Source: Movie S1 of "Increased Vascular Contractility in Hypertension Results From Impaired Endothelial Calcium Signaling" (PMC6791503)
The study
The authors cut open small mesenteric arteries from normotensive (WKY) and spontaneously hypertensive (SHR) rats, pin them flat with the endothelium facing up, and measure artery width and endothelial calcium together.

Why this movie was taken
It illustrates the method for assessing vascular reactivity. The endothelium is loaded with the calcium indicator Cal-520 (grey, brighter when calcium rises); the smooth muscle underneath is not significantly loaded. Widefield fluorescence, acquired at 10 Hz with a ×16 objective. Left panel: the artery, with the drug label and clock above; scale bar 100 µm. Superimposed blue lines mark the width (unfolded circumference) found by edge detection. Right panel: average width converted to equivalent diameter, plotted over time; scale bars 2.5 µm and 1 min. Phenylephrine (PE, 1 µM, an α1-adrenergic agonist) is perfused, and acetylcholine (ACh, 1 µM) is later added with it. The clock runs from 2 s to about 16 min. The rat strain is not stated.

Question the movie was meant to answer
Does the artery's width change when each drug is applied, in which direction, how fast and by how much?

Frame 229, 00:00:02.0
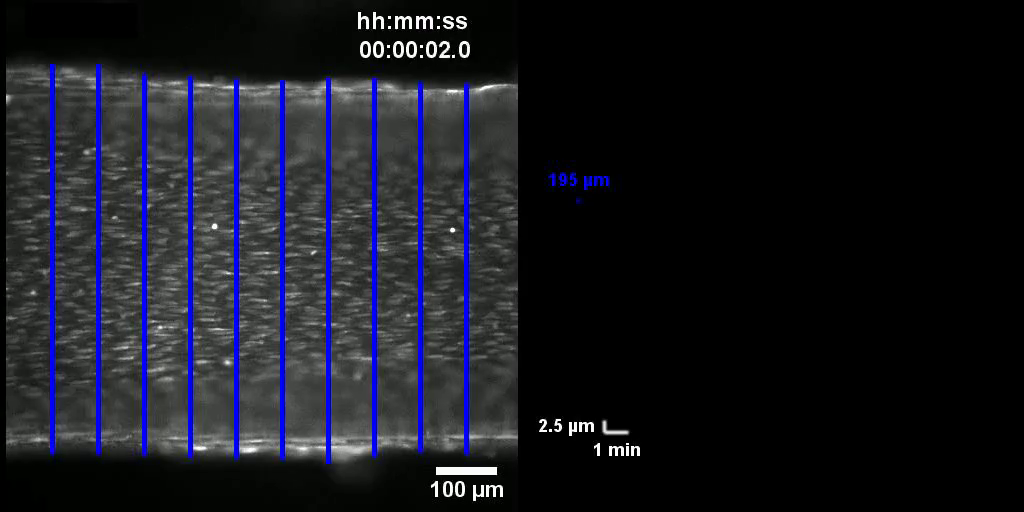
This is a resistance artery slit open into a sheet, its endothelium facing us over a layer of smooth muscle. The Cal-520-loaded endothelial cells appear as slender profiles lying along the vessel's long axis, the alignment endothelium typically takes under flow. The smooth muscle is essentially unlabelled; in such arteries it wraps circumferentially, so its shortening should pull the two cut edges together, along the measurement lines. Those edges are about 620 µm apart, which as a circumference gives the plotted diameter of 195 µm.

From other work, phenylephrine acts on smooth-muscle α1 receptors, which signal through Gq and IP3 to raise calcium, activate myosin light-chain kinase and drive contraction. Acetylcholine instead acts on endothelial muscarinic receptors; the resulting endothelial calcium rise releases nitric oxide and triggers hyperpolarization, both of which relax the muscle. The experiment therefore tests the muscle directly, then the endothelium's ability to oppose it.

No drug is labelled yet, so this is the baseline. Endothelial Cal-520 is mostly low, with scattered brighter cells that could reflect spontaneous calcium activity or just uneven loading; one frame cannot separate these. The opened vessel carries no pressure, so the muscle probably has little tone, but a single width cannot prove it.

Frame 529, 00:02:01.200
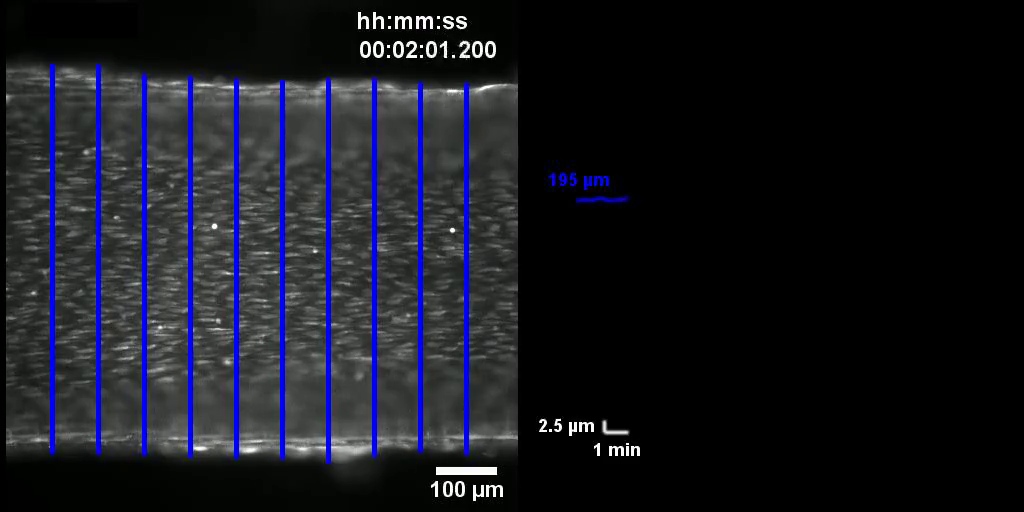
The artery holds a steady resting width for the first two minutes, with no drug label yet. Its equivalent diameter stays near 195 µm, wandering by only about half a micrometre, and the cut edges do not visibly move. The smooth muscle is therefore neither contracting progressively nor showing clear rhythmic vasomotion. Steadiness alone cannot tell relaxed muscle from muscle holding constant tone, though low tone remains my guess for an unpressurized sheet. The small wander could be slight muscle activity or edge-detection noise; either way, a drug response must exceed it.

The endothelium is quiet as a sheet but not silent. Most of the brighter cells stay bright in the same places, which favours uneven Cal-520 loading or stable differences between cells as the source of that pattern. On top of it, isolated cells flare briefly: three clear ones, near 0:27, 0:40 and 0:54, brighten within about 2 s and fade over the next few seconds, while their neighbours stay dim. These are probably spontaneous, cell-confined calcium events; in other intact arteries too, spontaneous release stays confined to single cells (PMC4836367). The width does not respond to them, so a handful of active cells does not change tone here.

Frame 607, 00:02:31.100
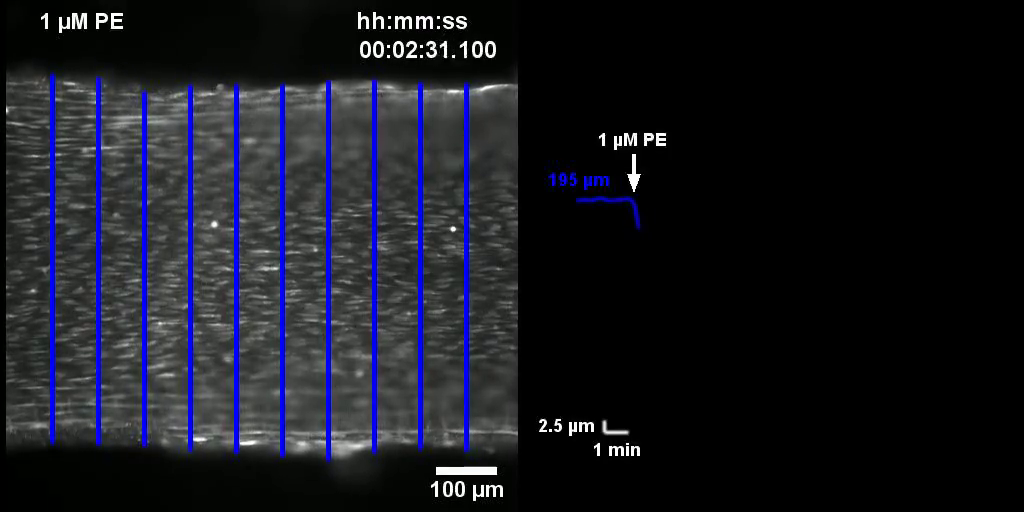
The smooth muscle is now contracting in response to phenylephrine. The first shortening appears at one end of the artery within about 5 s of the drug label, and the average diameter is clearly falling by 10 s; by now it has dropped about 6 µm (3%), far beyond the baseline wander, and is still dropping. The short lag probably combines drug delivery with the Gq, calcium and myosin-phosphorylation steps, none of which this movie shows directly.

The shortening is uneven. At the leading end the cut edges have drawn together by about 30 to 40 µm, while at the other they have moved less than 10 µm and started several seconds later, so the average conceals a regional response. Phenylephrine may be reaching the leading end first, or muscle sensitivity or restraint by the pins may differ along the vessel.

The endothelium shows no sheet-wide Cal-520 rise, and contraction does not depend on one. A single mid-sheet cell flares at about 2:24 to 2:28 and then fades, probably a real calcium event like those at rest. Endothelial cells near the margin of the contracting end also look brighter and sharper, but the moving sheet has probably brought them into focus, so that is weak evidence for a calcium signal.

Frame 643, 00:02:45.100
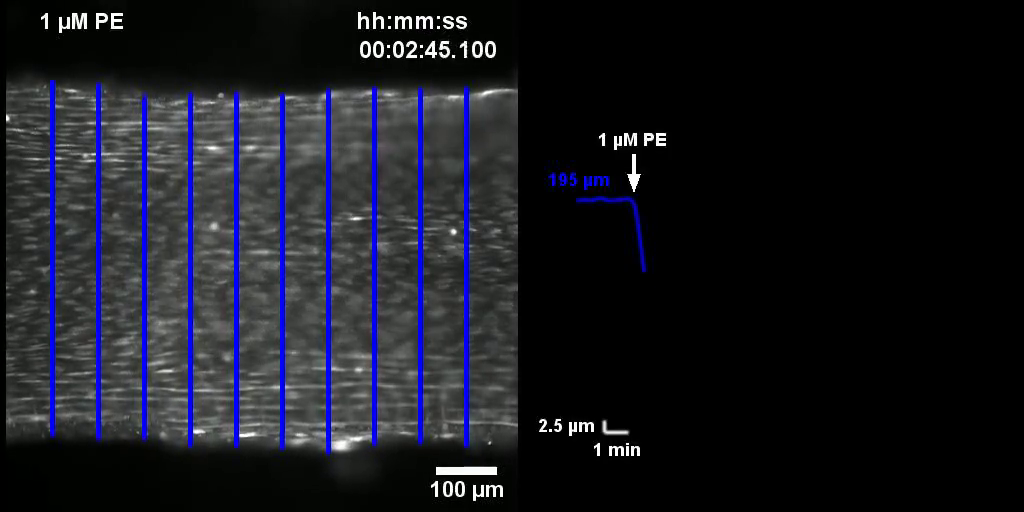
The smooth muscle keeps shortening at a steady, fast rate, and the contraction now involves the whole vessel. Diameter falls a further 6 to 7 µm in 14 s, close to half a micrometre per second, to about 12 µm (6%) below rest, with no slowing. The cut edges approach by roughly 13 to 26 µm at every measured position, including the end that had barely moved. This favours delayed drug arrival or slower muscle activation over fixed restraint by the pins as the cause of the earlier unevenness. Sustained myosin phosphorylation probably drives the shortening, carrying the endothelium inward with it.

A few endothelial cells, one near a cut margin and others in mid-sheet, brighten within seconds while close neighbours do not. Focus is drifting as the sheet moves, but such isolated changes suggest real calcium signals. In other mesenteric arteries, calcium and IP3 from contracting muscle can pass to the endothelium through myoendothelial gap junctions (PMC7418934); that link is only a possibility here. With so few cells active, any relaxing influence has not visibly slowed the contraction.

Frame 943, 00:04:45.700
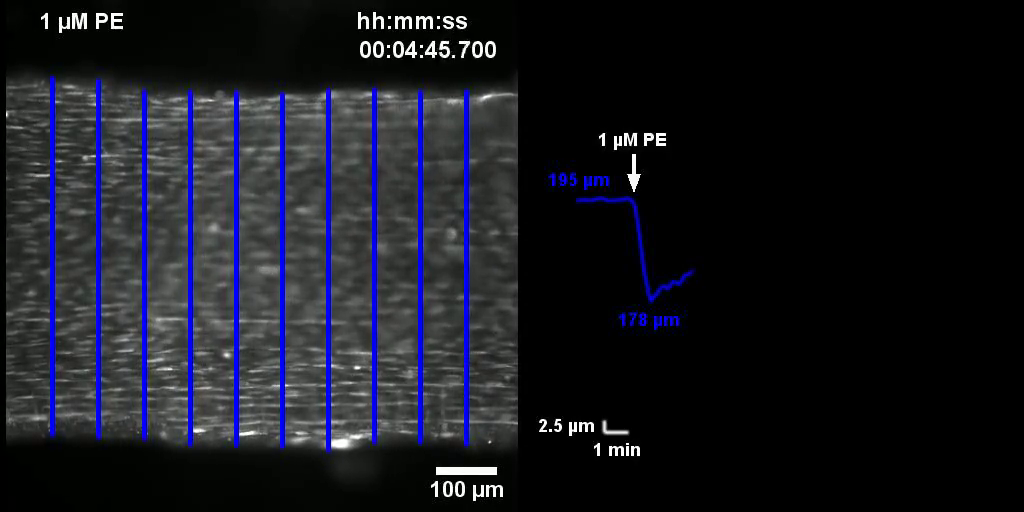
The smooth muscle has reached peak contraction and is now partly relaxing although phenylephrine is still labelled. Diameter fell to 178 µm, 17 µm (about 9%) below rest, roughly 45 s after shortening began. It then turned around without a plateau, climbing in small, irregular steps to about 183 µm, so a little over a quarter of the constriction is lost. The shortening had evened out along the vessel by its peak, which supports late activation rather than fixed restraint at the end that lagged.

A peak followed by decline fits IP3-driven store release giving way to weaker calcium entry, perhaps with receptor desensitization. Endothelial feedback, through nitric oxide or hyperpolarization, could also oppose the muscle, and drug delivery could vary. Width alone cannot separate these.

Endothelial Cal-520 shows no sheet-wide rise accompanying the relaxation. Single cells still flare: one near 4:25 fades within seconds, and another near 4:37, probably the same mid-sheet cell that flared as contraction began, dims over the next 10 s. These are probably real calcium events, but defocus in mid-sheet could hide smaller signals.

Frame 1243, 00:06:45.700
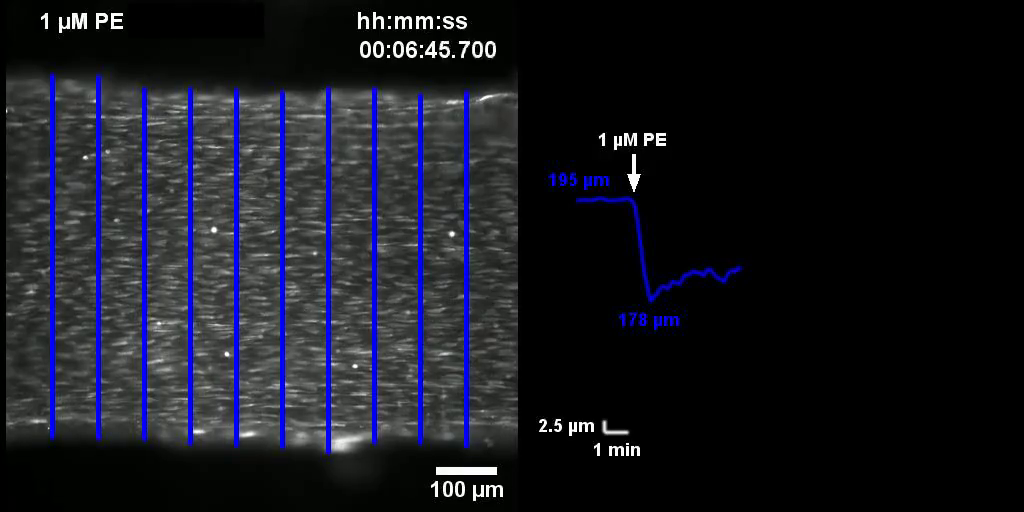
The smooth muscle has stopped relaxing and settled into sustained contraction under phenylephrine, holding about two-thirds of its peak shortening. Diameter stays near 183 µm, except for one transient renewed constriction: it falls by about 2 µm from about 5:27 to 6:00, then recovers within some 25 s. The endothelial cells crowd together and spread apart again in step, so this is a real change in tone and not edge noise, though a single dip does not establish vasomotion. Tone this steady fits continuing calcium entry and Rho-kinase-maintained myosin phosphorylation, neither visible here.

With mid-sheet now in focus, the endothelium still shows no sheet-wide Cal-520 rise; its sharper appearance is refocusing. Isolated cells flare and fade, however, and they bunch around the end of the dip: at least five, in different parts of the sheet, brighten between about 6:03 and 6:13. The muscle had begun to recover slightly before most of them fired, so they cannot have started the recovery, though they may have helped it. Myoendothelial feedback from the extra contraction could produce such timing, but so could chance. Basal nitric oxide could also restrain the plateau; in other rat mesenteric arteries, blocking its synthesis enhances phenylephrine contraction (PMC7538703).

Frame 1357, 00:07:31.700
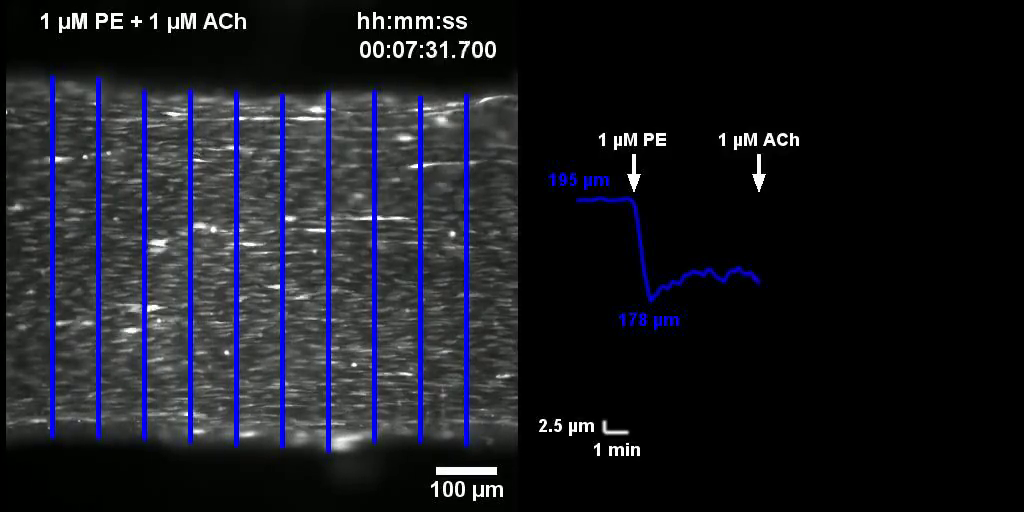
The endothelium has begun to respond to acetylcholine, ahead of any relaxation of the muscle. The drug label changes by 7:27; two or three cells brighten by 7:29, and a few dozen are now bright in Cal-520, scattered across the sheet, while most neighbours stay dim. Some form end-to-end strings along the vessel axis or small groups. Focus is steady and the tissue is still, so these are real calcium rises, probably muscarinic receptors driving IP3-mediated store release. In other arteries, endothelial cells differ in acetylcholine sensitivity and cells of similar sensitivity cluster, partly through unequal receptor expression (PMC4836367), so the first responders may be the most sensitive; spread through gap junctions or uneven early drug arrival are also possible.

The muscle is still contracted. It had tightened slightly, from about 183 to 181 or 182 µm, but most of that was over by about 7:22, before acetylcholine was labelled, and the spacing of cells across the vessel has been steady since, so the drug did not initiate it. This second dip strengthens the case for slow fluctuations in tone under phenylephrine. Nitric oxide and hyperpolarization, if triggered, have not yet visibly relaxed the muscle.

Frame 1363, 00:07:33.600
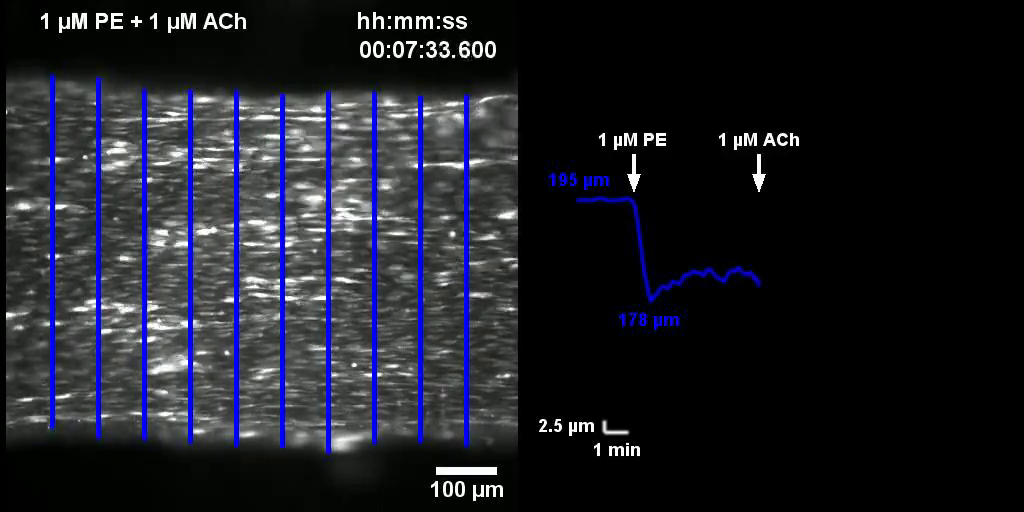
The endothelial response to acetylcholine is now spreading rapidly. In under 2 s it grows from a few dozen to well over a hundred bright cells, covering roughly a fifth of the sheet, without any change in focus that could mimic it. Nearly all first responders stay bright, so calcium activity is accumulating recruits rather than flickering from cell to cell.

Recruitment is patchy. Several clusters now surround earlier responders, while others appear where no cell was clearly active, and dim cells persist between them. No single wavefront crosses the sheet, and neither end of the vessel leads. This weakens uneven drug arrival as the main explanation and favours groups of cells with similar muscarinic sensitivity, each crossing its threshold for IP3-driven store release at a different time. Local spread of IP3 or calcium through gap junctions could enlarge the clusters.

The muscle has not clearly relaxed: plotted diameter remains near 181 µm, and cells across the vessel are at most a trace farther apart than 2 s ago. Endothelial calcium therefore clearly leads any dilation, as expected if nitric oxide or hyperpolarization must first act on the muscle.

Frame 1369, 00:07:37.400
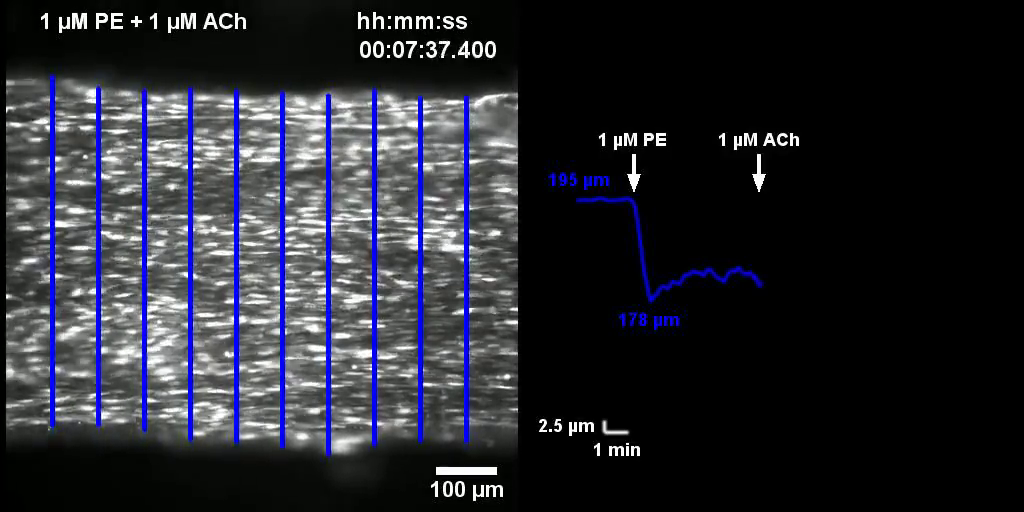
The acetylcholine response now involves most of the sheet: within 4 s, the share of endothelium with raised Cal-520 climbs from about a fifth to about two-thirds, along the whole vessel. Recruitment fills in the spaces between earlier clusters, still without a single travelling front, and a few mid-sheet patches lag behind. Less sensitive cells have probably now crossed their threshold for IP3-driven store release as the drug concentration rises, with gap-junction spread a possible contributor.

Most early responders keep about twice their resting brightness while new cells join, although a minority have slipped partway back. The sheet is therefore building a sustained signal by accumulation, with calcium release or entry matching removal in most cells.

The muscle has just begun to relax. Endothelial cells spread apart evenly across the vessel, about 1% in 4 s, equivalent to roughly 2 µm of diameter, and both margins move outward along the whole visible length. The plotted diameter, near 180 µm, hides this because two measurement lines at one end jump inward where the tissue does not. Dilation thus starts about 4 to 6 s after the first cells brightened, time enough for nitric oxide or hyperpolarization to act on the muscle.

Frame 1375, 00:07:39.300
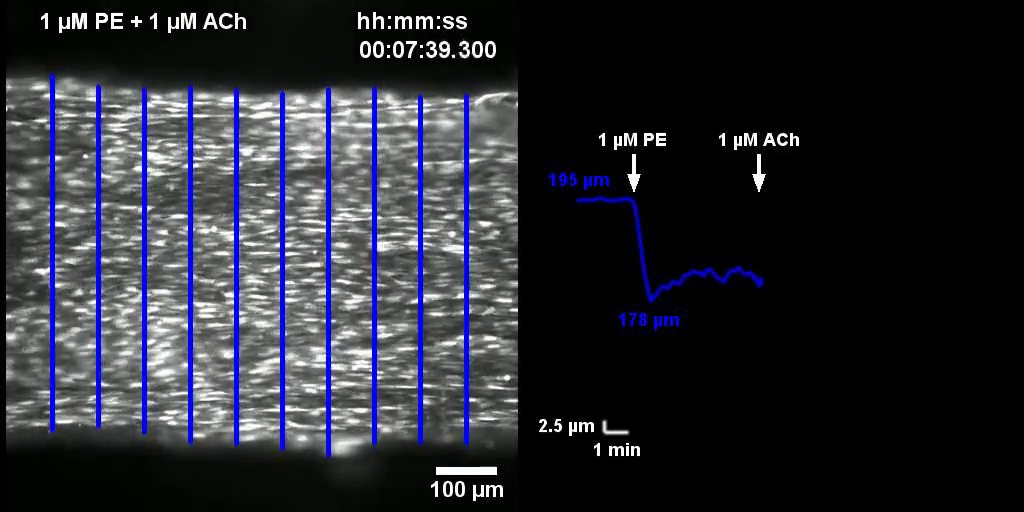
The smooth muscle is now relaxing fast enough to turn the plotted trace. Diameter rises by 1 to 2 µm in under 2 s, close to 1 µm per second, and the cut edges separate by several micrometres at nearly every measured position. Endothelial cells spread apart in proportion to their distance from the mid-line, so the whole visible sheet is lengthening around its circumference. This is much faster than the recovery from the earlier dip, which took some 25 s, and so argues against another spontaneous fluctuation in tone. A margin made brighter by calcium could bias edge detection, but it could not move cells apart in mid-sheet.

The endothelium remains broadly active. About 80% of the sheet is now clearly above its resting Cal-520 level: late cells are still joining while most early responders stay bright, and a few mid-sheet patches still lag.

That order, calcium first and relaxation seconds later, fits endothelium-dependent dilation, with nitric oxide, hyperpolarization or both lowering muscle calcium or its sensitivity to it. Timing alone cannot separate them. In other rat mesenteric arteries, acetylcholine relaxation was inhibited by buffering endothelial calcium or blocking nitric oxide synthesis (PMC7538703), which makes nitric oxide a likely carrier here.

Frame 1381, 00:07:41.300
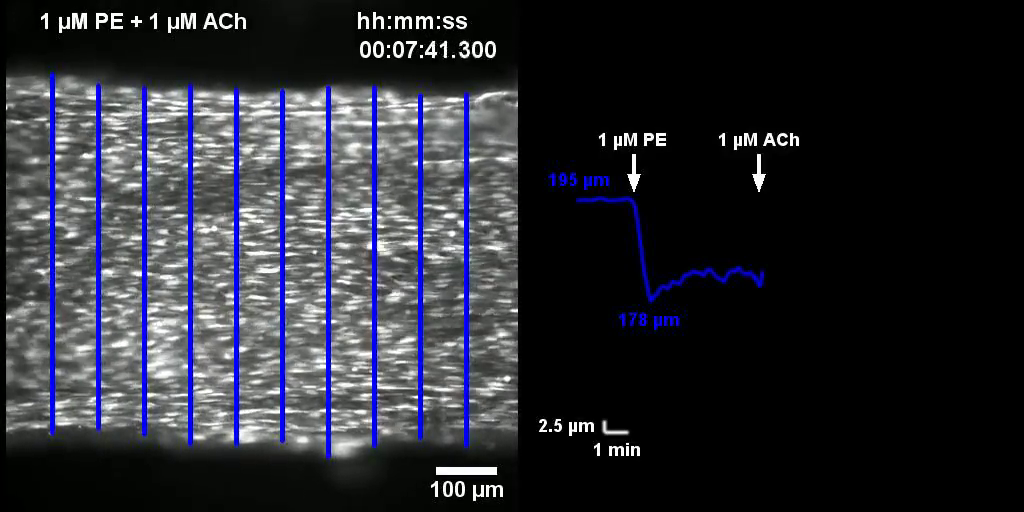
The smooth muscle goes on relaxing quickly. The plotted trace reaches about 183 µm, back at its earlier phenylephrine plateau, but it understates the change: two measurement lines shorten although the nearby tissue does not pull inward, so the edge detector has probably jumped there. Cells across the vessel are now about 3.5% farther apart than just before relaxation began, equivalent to some 6 µm of diameter. That is well beyond the 2 µm of recent tightening, so acetylcholine is already reversing the constriction itself. At about 1 µm per second the relaxation is roughly twice as fast as the phenylephrine contraction, which suggests active dephosphorylation of myosin as muscle calcium falls.

The endothelium is close to full recruitment: nearly nine-tenths of the sheet is above its resting Cal-520 level, and overall brightness has stopped rising. Many early responders have slipped partway down, but almost none has lost half its rise, while the lagging mid-sheet patches begin to fill. The muscle is therefore receiving a sustained signal from most cells at once, rather than from cells taking turns.

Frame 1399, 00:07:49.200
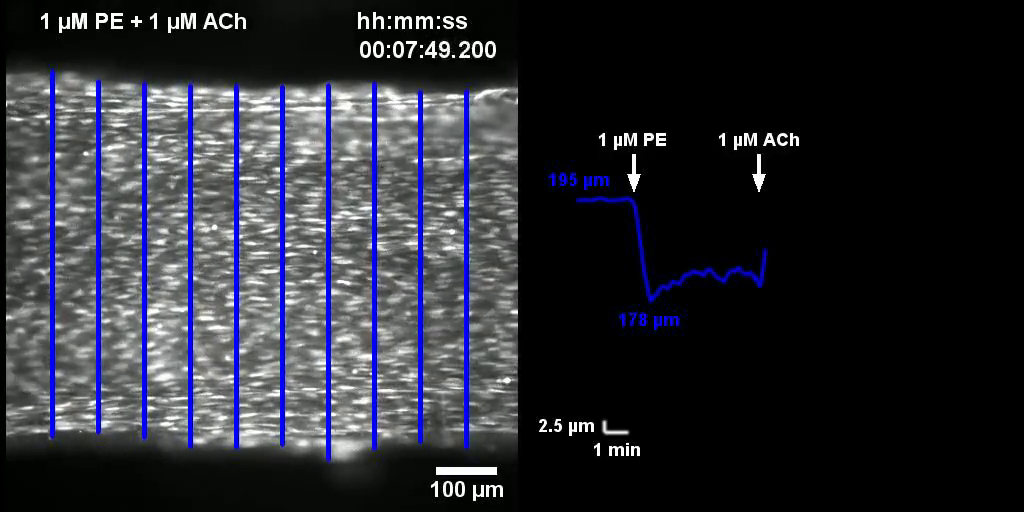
The smooth muscle has now relaxed well beyond its phenylephrine plateau. Plotted diameter climbs to roughly 186 µm, some 3 µm above its highest plateau value, which would mean about 40% of the tone present before dilation is gone. The spacing of cells across the vessel, less affected by edge-detection jumps, suggests nearer 60%. The sheet widens evenly along its length, and the rate has already fallen, from about 1 µm per second to a third or less of that. With phenylephrine still labelled, endothelial signals are probably lowering muscle calcium or favouring myosin dephosphorylation, and the slowing suggests the approach of a new balance.

The endothelial calcium response is evening out at a high level. Many of the brightest cells lose part of their Cal-520 rise, while the lagging mid-sheet patches brighten, so those were slow rather than unresponsive; over nine-tenths of the sheet is now above rest, and average brightness stays within about 5% of its peak. Store release has probably passed its first peak in many cells, with calcium entry or repeated release keeping the sheet active. The slowing of dilation therefore does not come from a loss of endothelial calcium.

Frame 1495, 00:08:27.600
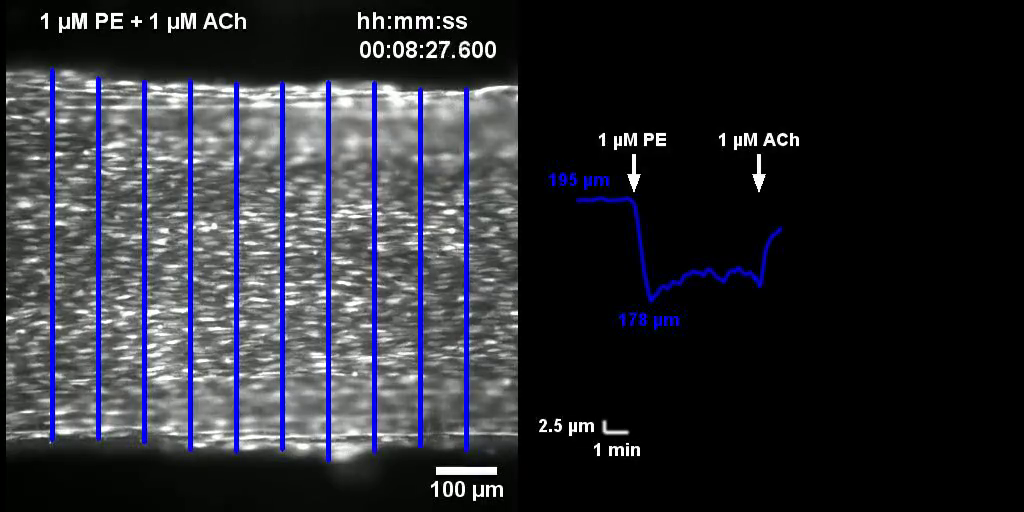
The smooth muscle is still relaxing, but much more slowly, as it approaches a new balance between phenylephrine's drive to contract and the endothelium's opposing signals. Diameter rises from about 186 to 190 µm, with more than half of that gain in the first 12 to 18 s and a slow creep afterward. By the plot, about two-thirds of the tone present just before dilation is now gone; cell spacing suggests about 80%. The cells separate evenly along the vessel, so relaxation involves the whole visible length. The slowing probably reflects myosin dephosphorylation nearing a new steady level. A switch between hyperpolarization and nitric oxide as the dominant signal is possible, but width cannot show it.

The endothelium stays active, with the mid-sheet Cal-520 rise still about nine-tenths of its peak, and largely the same cells stay bright over the last 20 s. This fits a sustained phase fed by calcium entry. A focus shift after about 8:01 sharpened mid-sheet and blurred bands near both cut margins, so brightness changes across it cannot be read as calcium changes in single cells.

